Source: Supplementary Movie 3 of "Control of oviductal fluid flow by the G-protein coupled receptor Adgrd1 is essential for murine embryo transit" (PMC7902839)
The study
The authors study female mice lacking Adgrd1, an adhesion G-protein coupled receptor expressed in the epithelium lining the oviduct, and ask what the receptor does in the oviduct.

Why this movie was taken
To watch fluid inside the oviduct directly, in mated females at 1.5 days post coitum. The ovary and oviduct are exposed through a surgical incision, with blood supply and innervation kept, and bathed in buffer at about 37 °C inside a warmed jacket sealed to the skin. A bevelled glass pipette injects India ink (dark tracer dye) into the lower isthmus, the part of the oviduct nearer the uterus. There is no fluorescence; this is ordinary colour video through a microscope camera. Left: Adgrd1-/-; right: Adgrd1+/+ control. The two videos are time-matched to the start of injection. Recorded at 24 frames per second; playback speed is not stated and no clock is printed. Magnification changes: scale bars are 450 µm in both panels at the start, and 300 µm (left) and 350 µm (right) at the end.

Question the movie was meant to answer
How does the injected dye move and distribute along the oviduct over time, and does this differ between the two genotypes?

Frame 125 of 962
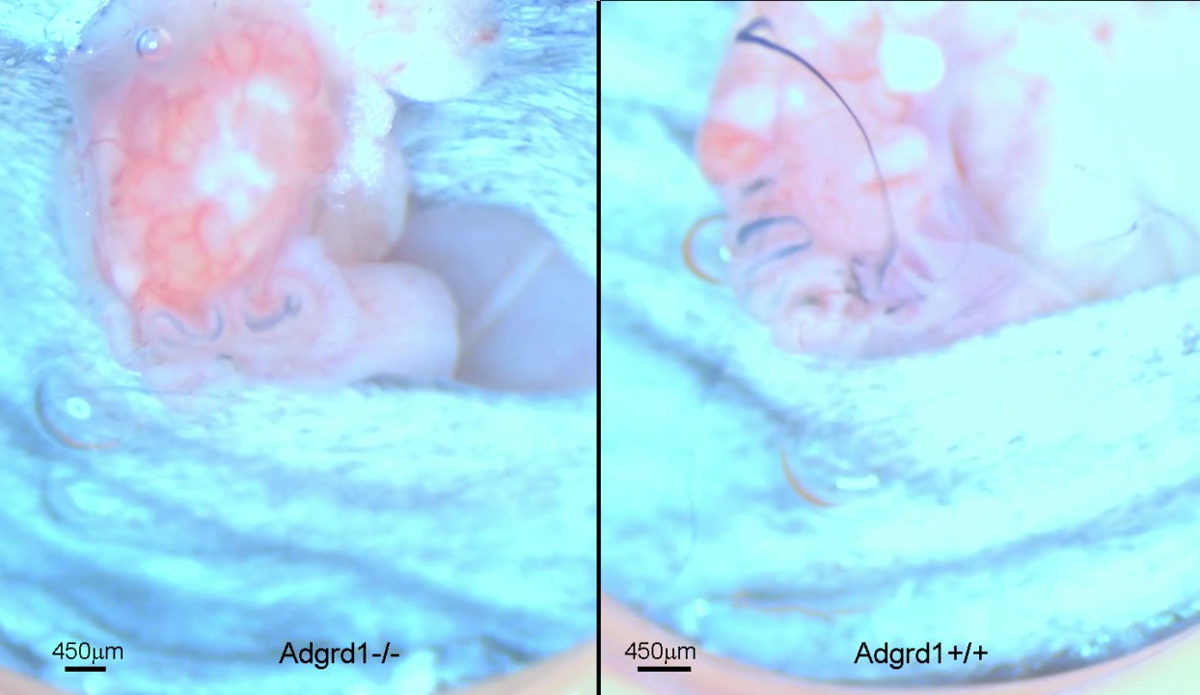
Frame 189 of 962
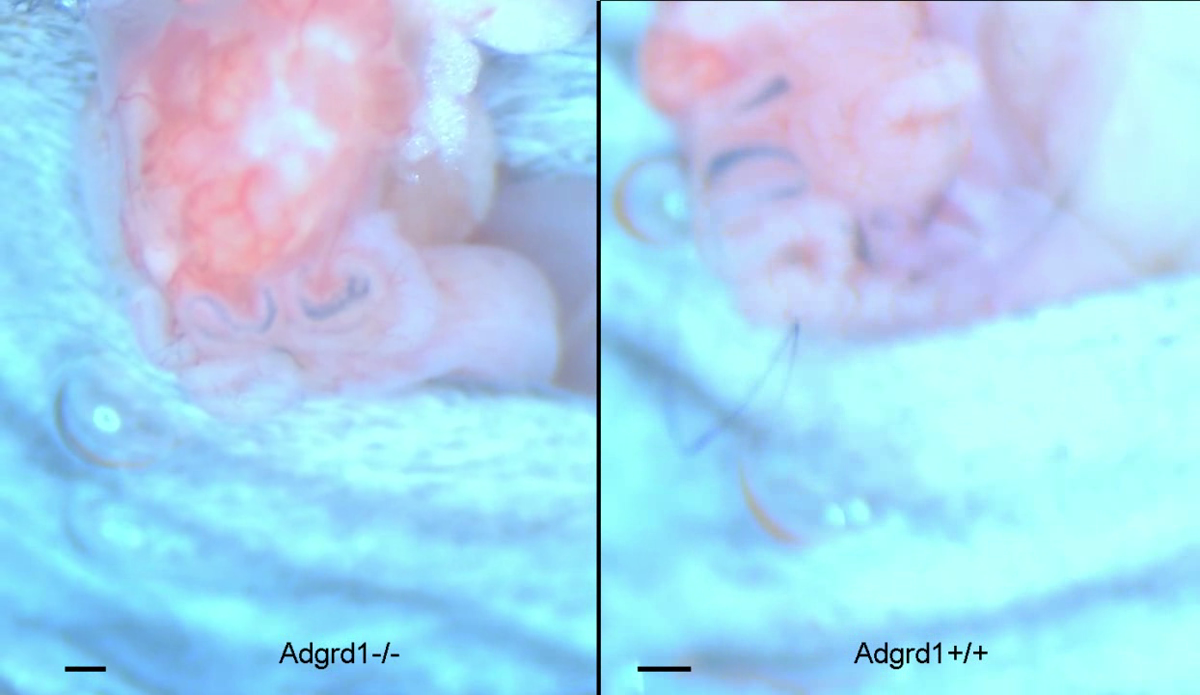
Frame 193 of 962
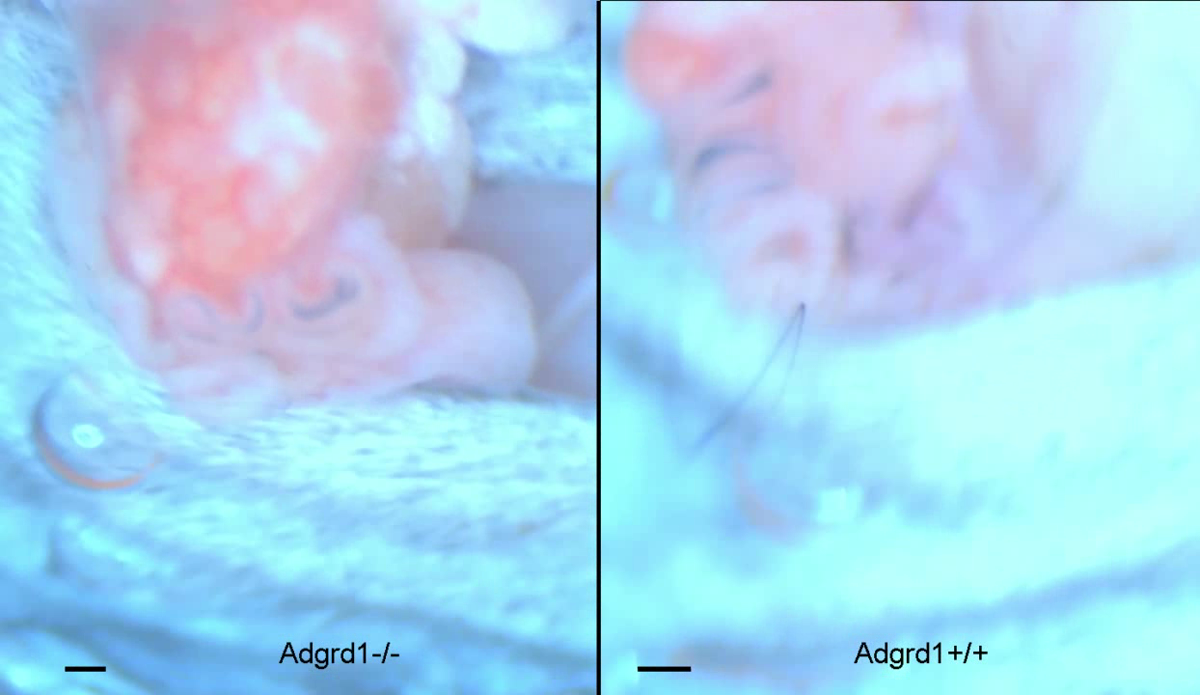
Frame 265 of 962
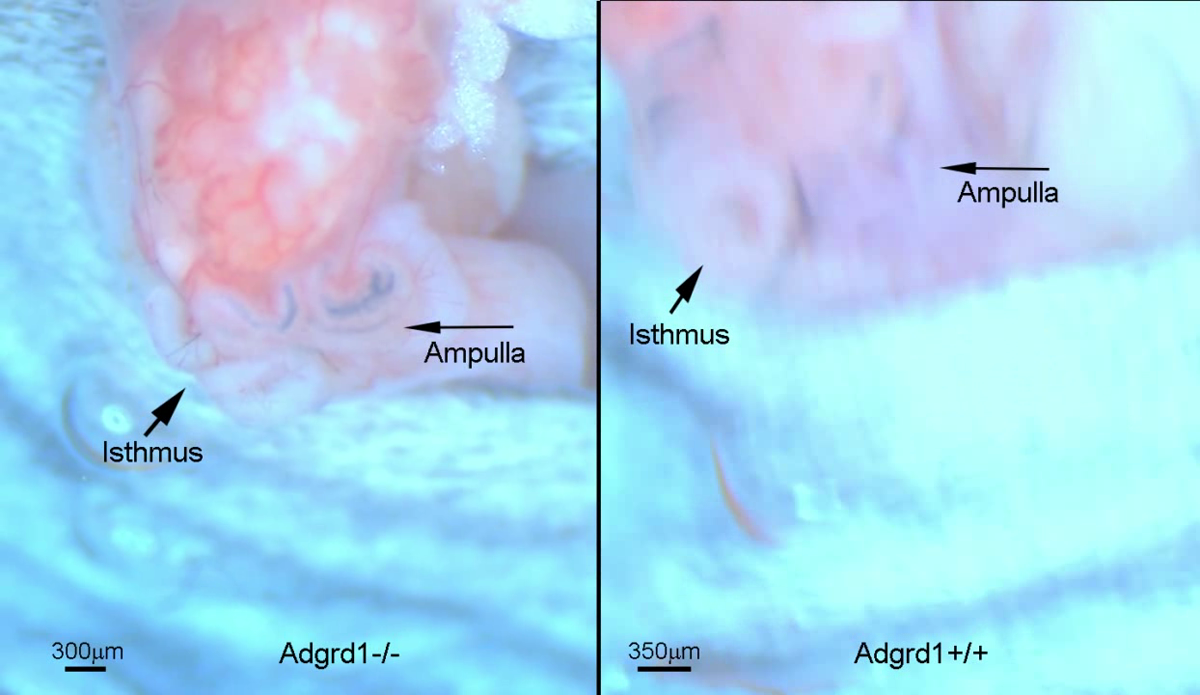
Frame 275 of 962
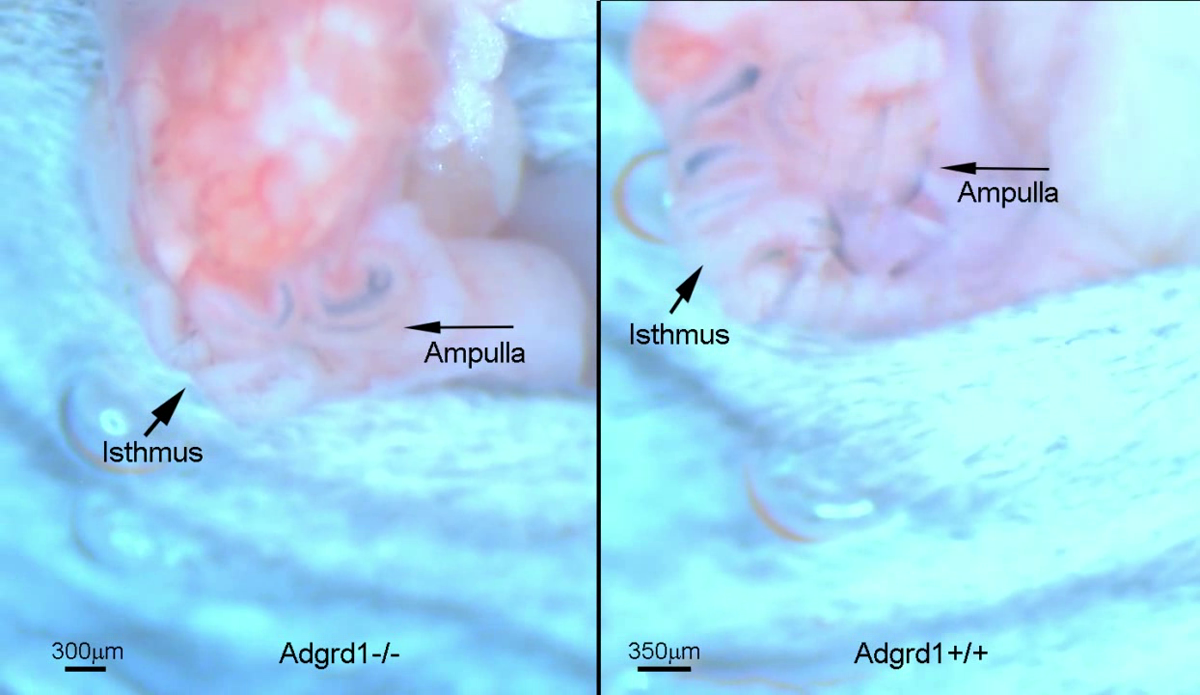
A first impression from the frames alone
Knockout isthmus is rinsed clear in order from the injection side, with no visible refilling. Seen: ink reaches the ampullary coil by about frame 49. The nearest loop is clear by about 97, the zigzag curves by about 275 and the last short curve by about 350, and none visibly refills to frame 961. The control's injection-side curves also clear, but its ink keeps returning between loops farther along. Inference: clear fluid entering behind the ink and running toward the ovary explains the order. It would oppose embryos leaving the ampulla if the knockout fails to reduce such flow. One animal per genotype and uncontrolled injection pressure leave this suggestive.

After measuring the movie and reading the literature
Knockout oviduct also clears ink toward the ovary
In the one Adgrd1-deficient mouse oviduct filmed, ink injected near the uterus did not stay put but stalled for seconds and then left the visible isthmus in order toward the ovary, and the one normal oviduct beside it lost ink from its two nearest loops in the same order.

This movie holds one Adgrd1-deficient and one control oviduct. Replication, injection pressure, wall contraction and the source of the clear fluid cannot be tested in it, so what follows describes these two recordings, not the genotypes.

Embryos of Adgrd1-deficient mice are trapped in the ampulla, and the source paper argues that fluid flow toward the ovary fails to subside after ovulation. It describes dye in the mutant as filling the oviduct at once and then changing little.

The first reader saw that the mutant isthmus clears. The pixels confirm this. The ink line in the loop nearest the injection disappears by frame 85. The zigzag holds its ink until about 250 and then empties, followed by the short curve by about 350. The rear edge of the ink advances from 0 px at frame 245 to 112 px at 333 along the traced path, and clearing time rises with position over 12 bins (rank correlation 0.88, with three small reversals). Meanwhile a second, outer line appears in the coil at frame 241 and strengthens, so ink has moved on and not merely faded. No ink line returns.

Several results limit the reading. The order is not special to the mutant: the control's near and next loops fall to half at 245 and 273 and do not refill past half. Only its third loop refills, and two of those three crossings coincide with focus jerks. The mutant ink stalls for about 160 frames before sweeping on, which does not look like steady flow, and the largest edge step spans a body jerk. Ink leaks from the puncture in both animals, and I could not measure the direction in which the first loop emptied. Published mutant material mostly shows persisting ink: stills over 3 s and a 12.5 s kymograph in which only the most isthmic patch fades.

Net movement toward the ovary is therefore the best account of the zigzag and curve. Its driver is untested, and so is any effect on embryos, though the paper already proposes that such flow opposes embryo passage.

Ovary-ward ink flow is reported in the paper for both genotypes, and in normal mice near ovulation, to and fro in the isthmus and one-way beyond (PMC13128679). What is left is modest: in this recording the mutant isthmus clears in order after a stall, so 'relatively little change' does not describe it.

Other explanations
1. Leak back through the puncture. For: dark threads stream outside both oviducts after withdrawal. Against: the injection-side edge advances and a new outer line appears farther on. About 10% as main cause for zigzag and curve, about 35% for the first loop, whose clearing direction I could not measure.

2. Residual injection pressure, or bath buffer entering at the puncture. For: pressure uncontrolled; coil fills right after withdrawal. Against: a stall of about 160 frames before the later movement. About 25% as driver.

3. Muscular release of a held bolus. For: stall then sweep. No wall contraction was measured. About 35% as driver.

4. Body jerk. For: the largest edge step (28 to 79 px) spans the jerk. Against: movement of 28 px before it and 33 px after it; jerks near 128 and 190 moved nothing. About 20% as contributor.

5. Steady secretion pushing the ink. For: the paper's ligation results. Against: the stall does not fit a steady flow. About 25% as driver.

6. Focus, lighting or dilution. Against: clearance persists in sharp frames while the coil keeps contrast. Below 5%. Dye sticking to epithelium (reported by the authors for rhodamine-dextran) could explain coil ink that persists.

Drivers 2-5 can act together, so their figures need not sum to 100%.

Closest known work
PMC13128679 (opened) is nearest outside the source: ink injected in the lower isthmus of normal mice around ovulation moves to and fro toward the ovary in the lower and middle isthmus, then one-way to the fimbria. Same: assay and net direction. Differs: stage, no mutant.

PMC7902839 (source, opened): same movie; reports adovarial flow in both genotypes and the proposed opposition to embryo passage, but describes mutant dye as nearly unchanging.

Hino and Yanagimachi 2019: not found in PMC and not opened; known only as cited in those two papers.

Left as new: only that the isthmus in this mutant recording clears in order after a stall, contrary to the paper's description.

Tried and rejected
Focus or zoom as the cause of clearing (rejected). Early outer-arc signal as real ink (rejected: displaced inner line). Path kymograph for the first loop (unusable; replaced). Late trace rises as refilling (no ink line seen). My earlier statement that the control near loop rebounds is narrowed: its dip to 41 and rise to 68 never crossed the half level. The order of clearing as a genotype difference (rejected). Matching Fig. 4f to this movie (unresolved: jerks about 3.5 s apart there, about 2.8 s here at 24 fps). Six other searches gave nothing closer; PMC13128679 came from a check.

